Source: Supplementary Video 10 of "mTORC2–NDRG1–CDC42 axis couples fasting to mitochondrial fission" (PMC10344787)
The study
The authors examine how fasting or lipid availability affects signalling by the kinase complex mTORC2, and whether mTORC2 and its known downstream target NDRG1 have any part in mitochondrial dynamics, using mouse liver and cultured cells.

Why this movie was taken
It is one of a set of live-cell movies following NDRG1 and mitochondria under different conditions. Here NIH3T3 mouse fibroblasts were treated with siRNA against Rictor (an mTORC2 component) and express mCherry-tagged wild-type NDRG1 (red). Mitochondria are stained with MitoTracker Green (green). Cells were kept in serum-free medium with the dye for 30 min, then washed and imaged. Single confocal planes, 63x objective; the methods give one frame per 27 s for simultaneous two-colour imaging, over 10 min; this file has 16 frames. One panel; a thin white box marks a region of interest. No clock or scale bar is visible in the frames supplied.

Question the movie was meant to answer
When Rictor is silenced, how does wild-type NDRG1 behave relative to mitochondria, how long do any contacts last, and what happens to the mitochondria involved?

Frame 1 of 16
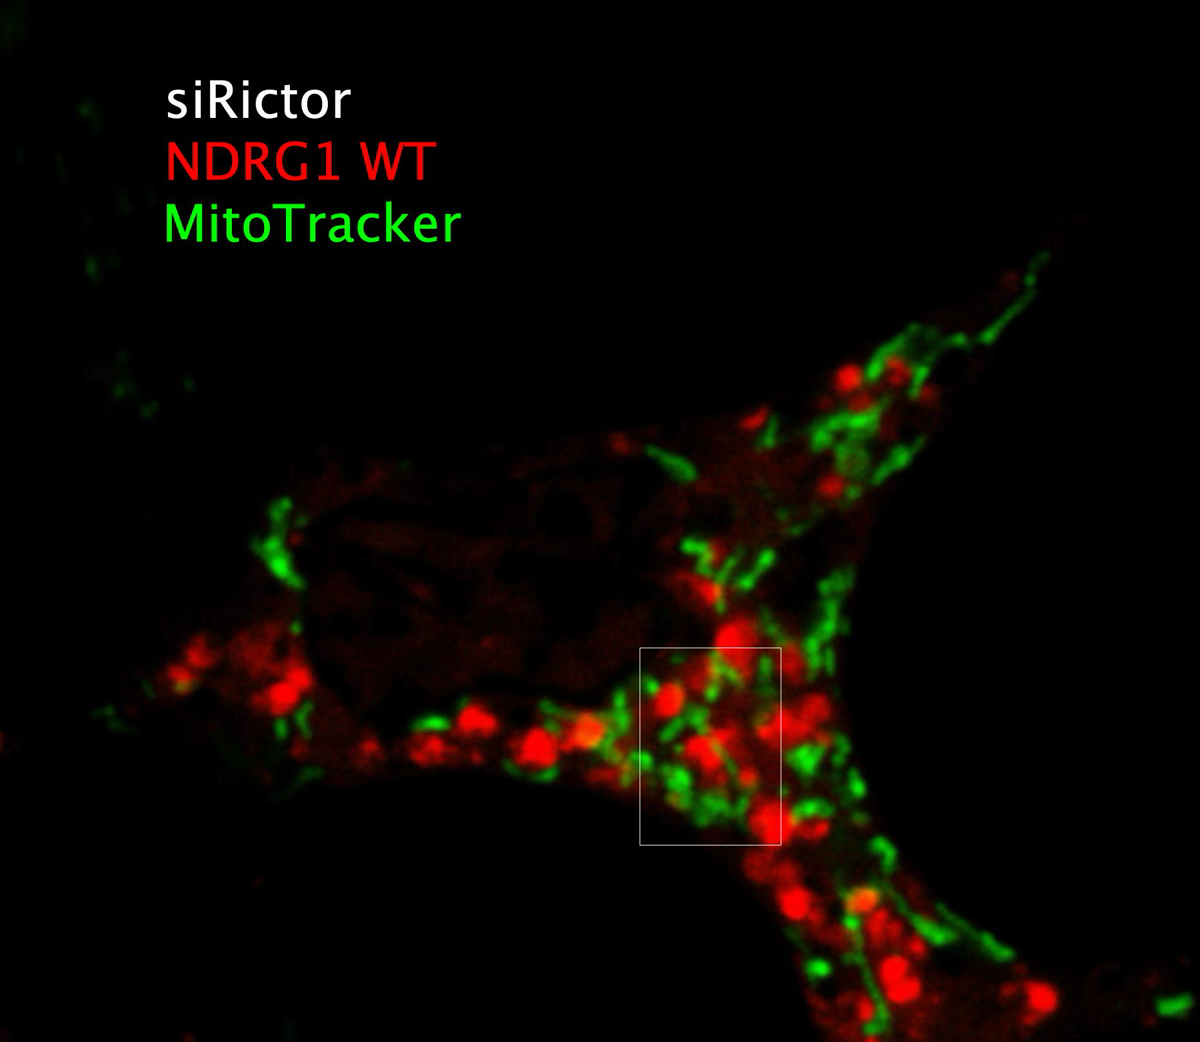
This NIH3T3 fibroblast keeps its mitochondria and NDRG1-bearing compartments crowded into the cytoplasm around a large, mostly unlabelled nucleus and along its tapering processes. Mitochondria normally alternate between fusion, by mitofusins and OPA1, and fission, in which ER and actin constrict a tubule before DRP1 cuts it; in HeLa cells lysosomes sit at over half of division sites (PMC8429648). mTORC2 activates SGK1, which phosphorylates NDRG1, a protein linked in other cells to recycling endosomes (PMC1952073). Silencing Rictor should lower that phosphorylation, and in renal carcinoma cells it lowered total NDRG1 too (PMC10253553), so the movie asks whether wild-type NDRG1 still engages mitochondria, for how long, and whether they divide.

At the start, NDRG1 is concentrated in rounded bodies, some clustered, with only a faint diffuse pool. A large one in the lower process is already crescent-shaped and a small one beside the box already has a darker middle, which hints that NDRG1 lies on the membrane of some compartments. These are probably endosomes or lysosomes, although mCherry resists degradation and some may be lysosomal build-up of the tag (PMC3931630). Mitochondria are mixed: short rods and compact pieces near the nucleus, including in the boxed region, and longer tubules in the processes, one of them running unbroken past a large NDRG1 body in the lower process. Short profiles alone do not show recent fission, since one optical plane cuts through tubules. Many NDRG1 bodies abut mitochondria and a few overlap with MitoTracker, but in such crowded cytoplasm proximity may be chance; persistence and outcome must tell.

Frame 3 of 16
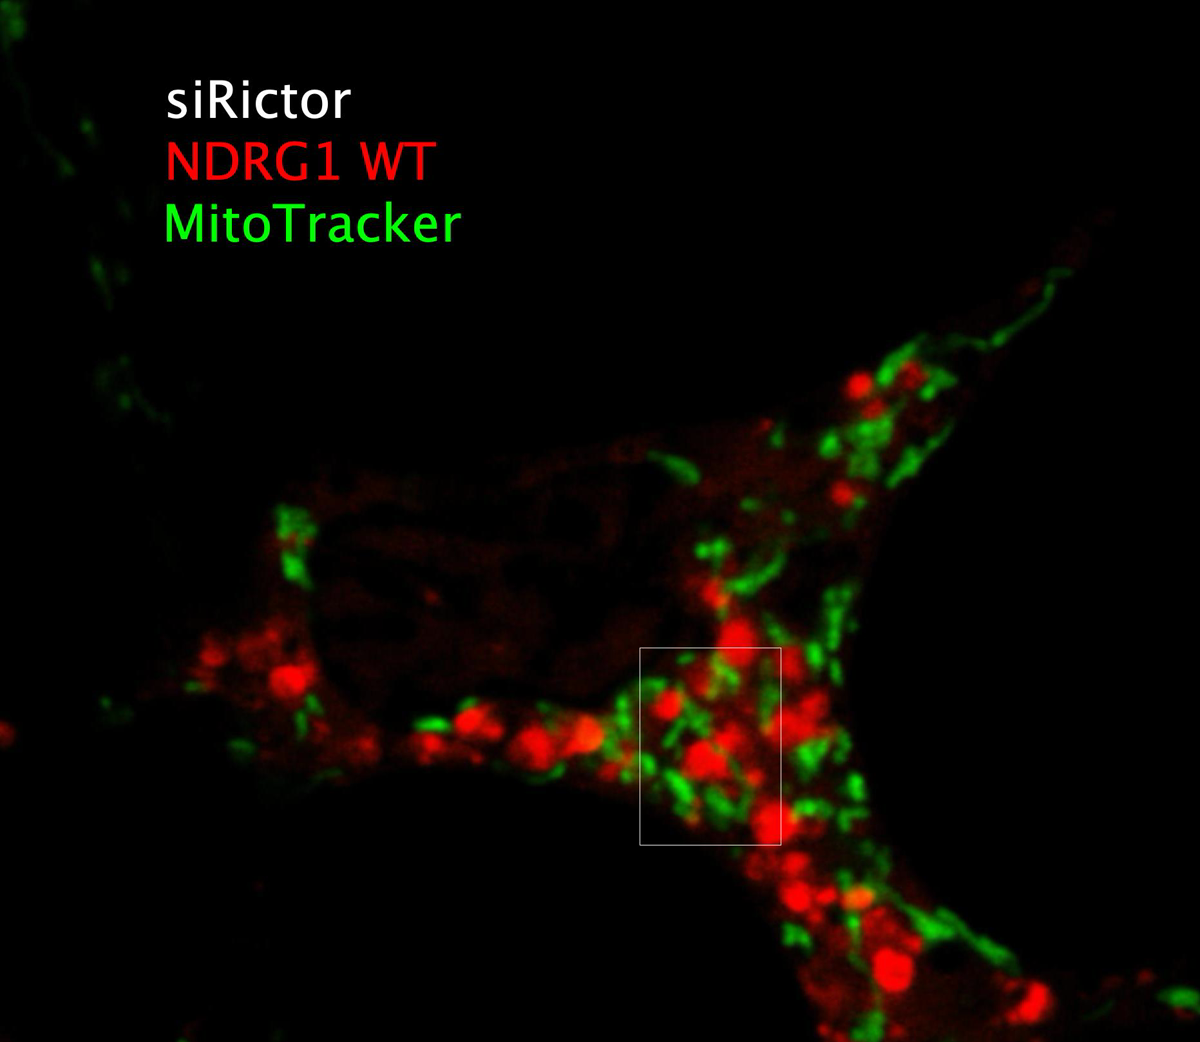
A mitochondrial tubule thins where it passes a large NDRG1 body in the lower process, the first change here that looks like constriction. Its faintest stretch holds about 45% of the MitoTracker signal of its dimmer end just after the start and only about 18% by the end of this interval, while both ends stay bright. A thread beside an NDRG1 body is what an early division would look like, but a tubule dipping out of the plane between two in-focus ends would look the same.

The larger NDRG1 bodies around the nucleus hold their positions while the mitochondria between them bend, slide and regroup. In the boxed region the central NDRG1 body stays against its mitochondrial neighbours, and the packed mitochondria beneath it resolve into more distinct rods, by fission, untangling or tilting; no single tubule there can be followed to a cut. Just beyond the box, beside the nucleus, neighbouring short rods give way to one longer curved tubule, so fusion or realignment is also possible.

These contacts outlast one frame interval, but bulky, slow-moving compartments would remain neighbours without a tether. Two rounded NDRG1 bodies also keep their MitoTracker overlap throughout, which fits stable shared compartments, perhaps lysosomes holding dye or mitochondrial material, better than passing contacts. The left-hand cytoplasm draws slightly toward the nucleus and the upper process swings sideways, so some organelle displacement there is movement of the cell itself.

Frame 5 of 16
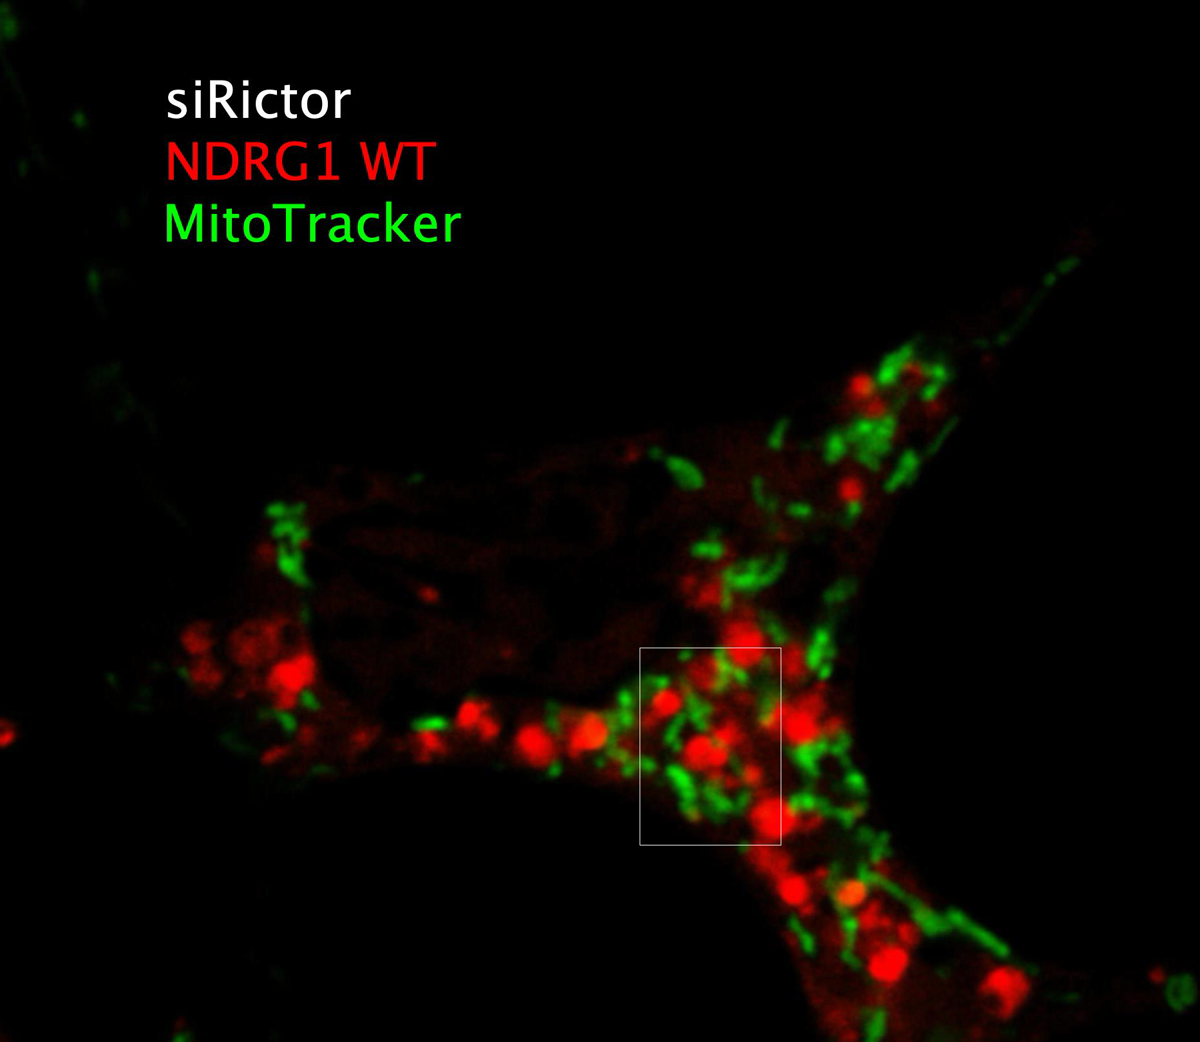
The thinned mitochondrial tubule in the lower process draws down further to a barely labelled thread, still running along the edge of the large NDRG1 body, with about an eighth of the MitoTracker signal of its dimmer end. The upper part stays a bright beaded rod and the lower part gathers into a compact piece. Constriction next to an NDRG1 body explains this; so does a middle stretch sinking out of the plane.

NDRG1 bodies in the boxed region keep their mitochondrial neighbours for roughly another minute, with no clear division beside them. The central NDRG1 body briefly opens into several lobes and then compacts again, so it is probably a cluster of vesicles jostling or tilting through the plane. The mitochondria beneath it, which had looked like separate rods, join into a nearly continuous arc and stay closely linked. That weakens the earlier suggestion of fission there, though end-to-end contact is not proof of fusion.

Just outside the box, toward the concave cell edge, scattered mitochondrial pieces gather into a looped chain next to persistent NDRG1 bodies. Above, a longer rod appears and then gives way to shorter, dimmer profiles, with no large NDRG1 body at the break; movement out of the plane explains this as well as fission does. The thin tubule in the upper process likewise becomes faint and interrupted.

Both double-labelled bodies persist, so their overlap still looks like a lasting property rather than a passing contact.

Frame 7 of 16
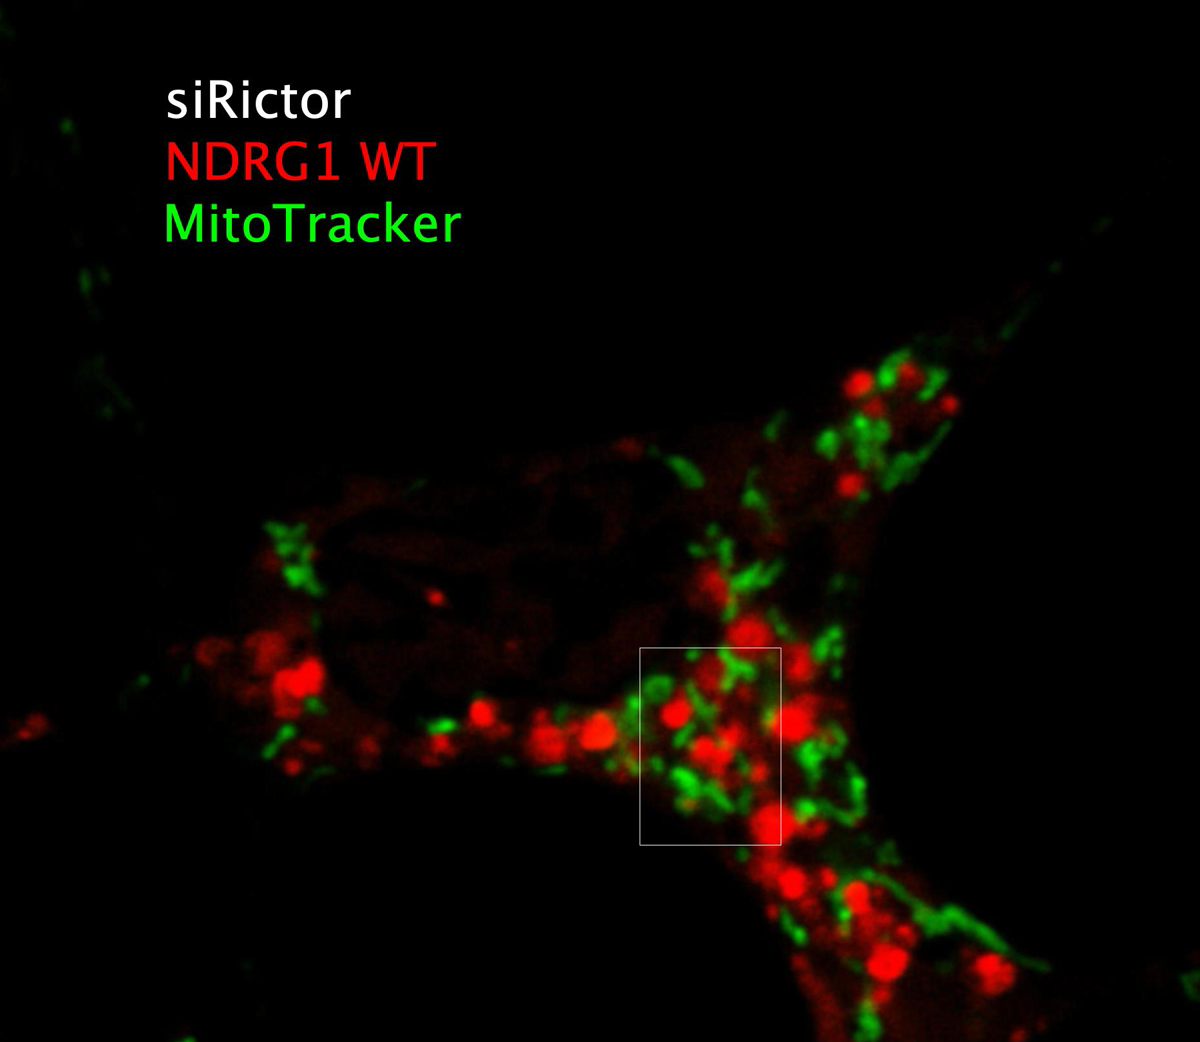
The mitochondrial thread beside the large NDRG1 body in the lower process now breaks, making this the best candidate so far for division at an NDRG1 contact. MitoTracker in the gap drops to a few percent of the ends, an upper rod stays against the double-labelled body and a compact lower piece lies away from it, with a faint fragment between them. A second, smaller NDRG1 body touches the lower piece. The order, thinning and then separation over about two minutes, fits fission, though one optical plane cannot exclude a dipping link, and NDRG1's presence does not show that it caused the break.

NDRG1 bodies still hold their places among the boxed mitochondria, so several neighbour relationships have now lasted through the recording so far, without a traceable division in the box. The central NDRG1 cluster spreads into lobes once more, supporting the idea of several jostling vesicles. Beneath it the mitochondrial arc shifts into angled, overlapping rods, which suggests its earlier continuity was at least partly end-to-end contact. Toward the concave cell edge, the chained pieces now read as a smoother hooked tubule beside a persistent NDRG1 body; fusion or alignment in the plane could produce this.

The double-labelled body in the lower process loses about three-quarters of its MitoTracker signal while NDRG1 stays bright, so my view that both overlaps were lasting needs correcting. A mitochondrion may have slid away above or below it, or the dye may have faded inside a lysosome. Along the outer edge of that process, two mitochondria that began overlapping side by side now read as one line with a thin extension farther out.

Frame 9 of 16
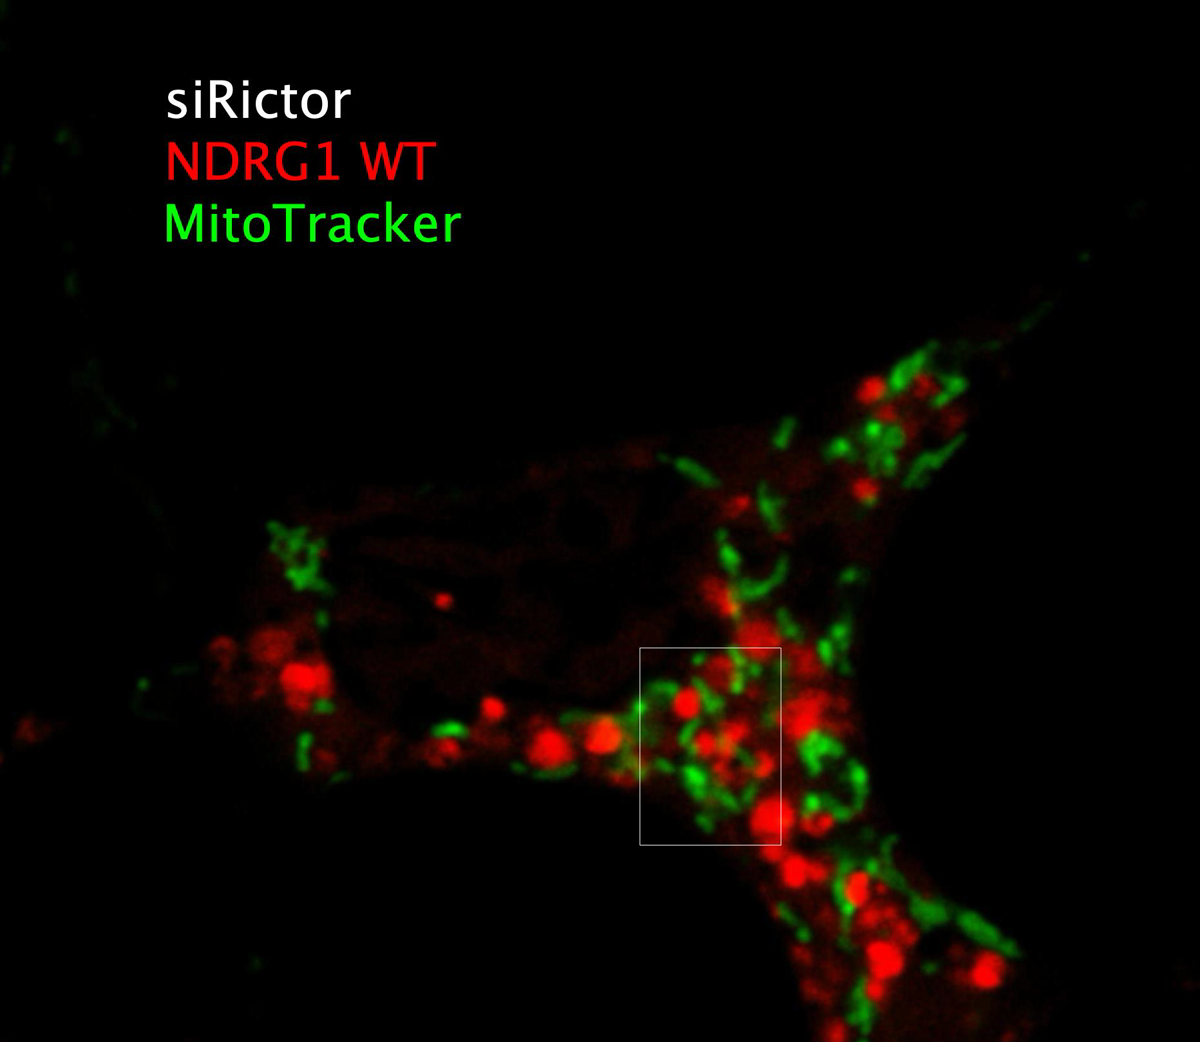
The two halves of the mitochondrial tubule beside the large NDRG1 body in the lower process stay apart, with only a trace of MitoTracker between them, and the lower half remains against NDRG1. That strengthens the case for division there, although the link could still lie out of focus: a small NDRG1 body over the nucleus has brightened several-fold since the start while a neighbouring cell's mitochondria have dimmed, so the plane or the cell has shifted in depth.

Along the outer edge of the same process, a narrow, dim gap opens between two stout mitochondria as the thin outer extension withdraws. These two began as overlapping profiles with separate ends, so they have probably slid apart rather than divided, and no large NDRG1 body sits at that gap.

Beside the nucleus, just above the box, a branched mitochondrial group next to an NDRG1 body resolves into a short rod and a separate curved tubule; fission or the sliding apart of overlapping mitochondria would both explain this.

Within the box, the central NDRG1 cluster loosens further into distinct vesicles but keeps its mitochondrial neighbours, again without a traceable cut. The hooked tubule near the concave edge curls into a tighter loop and stays intact beside NDRG1, so prolonged proximity does not by itself predict division.

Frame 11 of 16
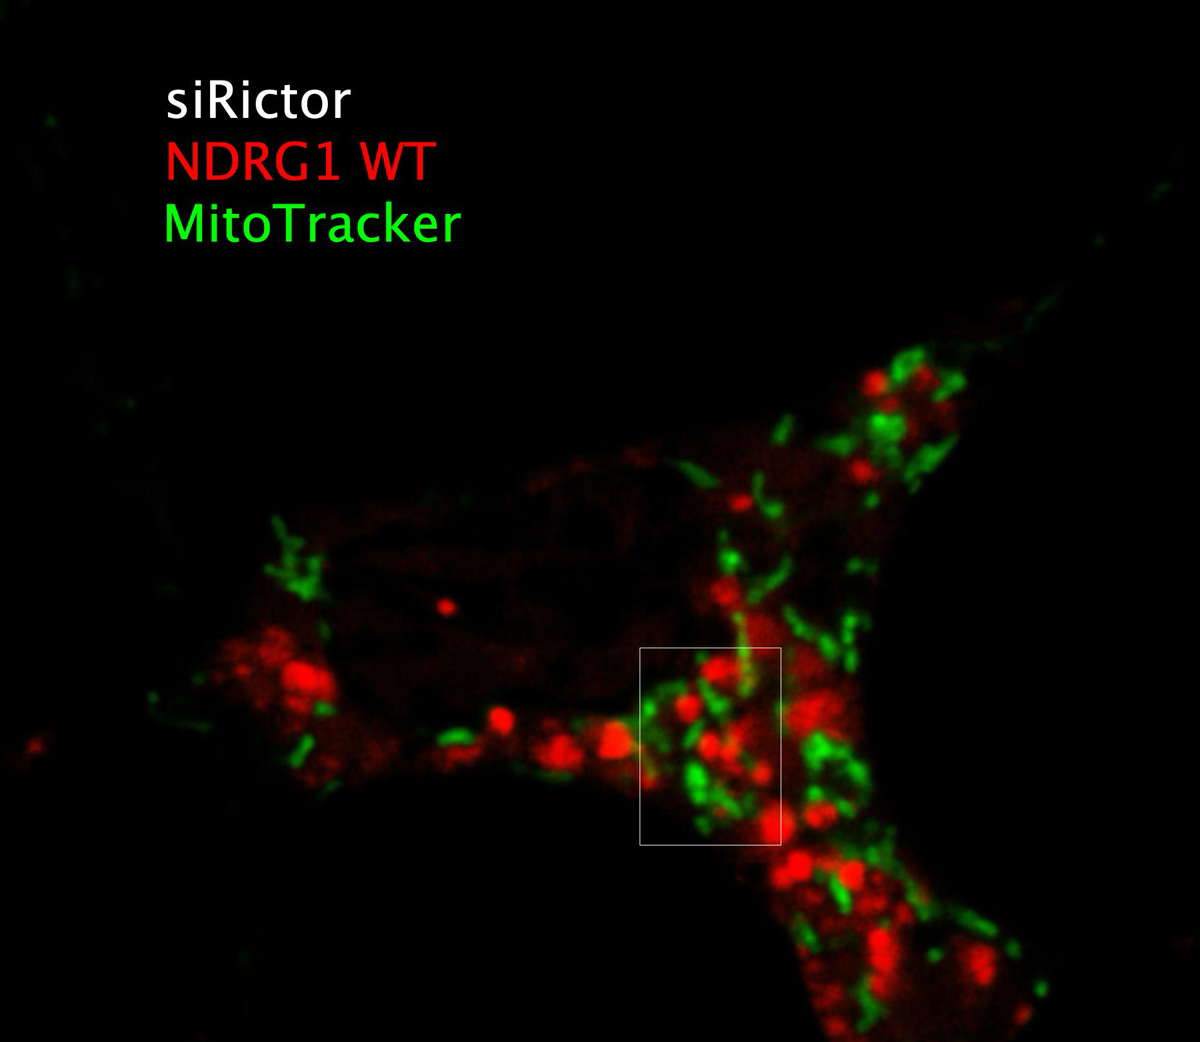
NDRG1 compartments themselves now change around the box: the large body just above it fades, the large body at its lower corner loses about 40% of its bright area, and another body brightens inside its upper edge. They have probably moved in depth, so the neighbours of a mitochondrion are less fixed than they had seemed.

As the large upper body fades, mitochondrial profiles above and below it read as one slender, straight tubule running between NDRG1 bodies and down into the box. It may have been one tubule partly out of the plane, or two pieces that aligned or fused. It is unbroken despite touching NDRG1, so this contact has not visibly led to division. The central NDRG1 vesicles keep their mitochondrial neighbours.

In the lower process, the separated halves of the inner tubule stay apart, the lower one still pressed against the large NDRG1 body. At the outer edge, the gap between the two stout mitochondria is clear, and the outer one loses the bead at its tip to a separate small piece, with another farther out; these could be fresh pieces or parts of a tubule bending through the plane. Near the concave edge, the loop persists while pieces above it line up into a longer chain, so fusion or realignment remains possible alongside any fission.

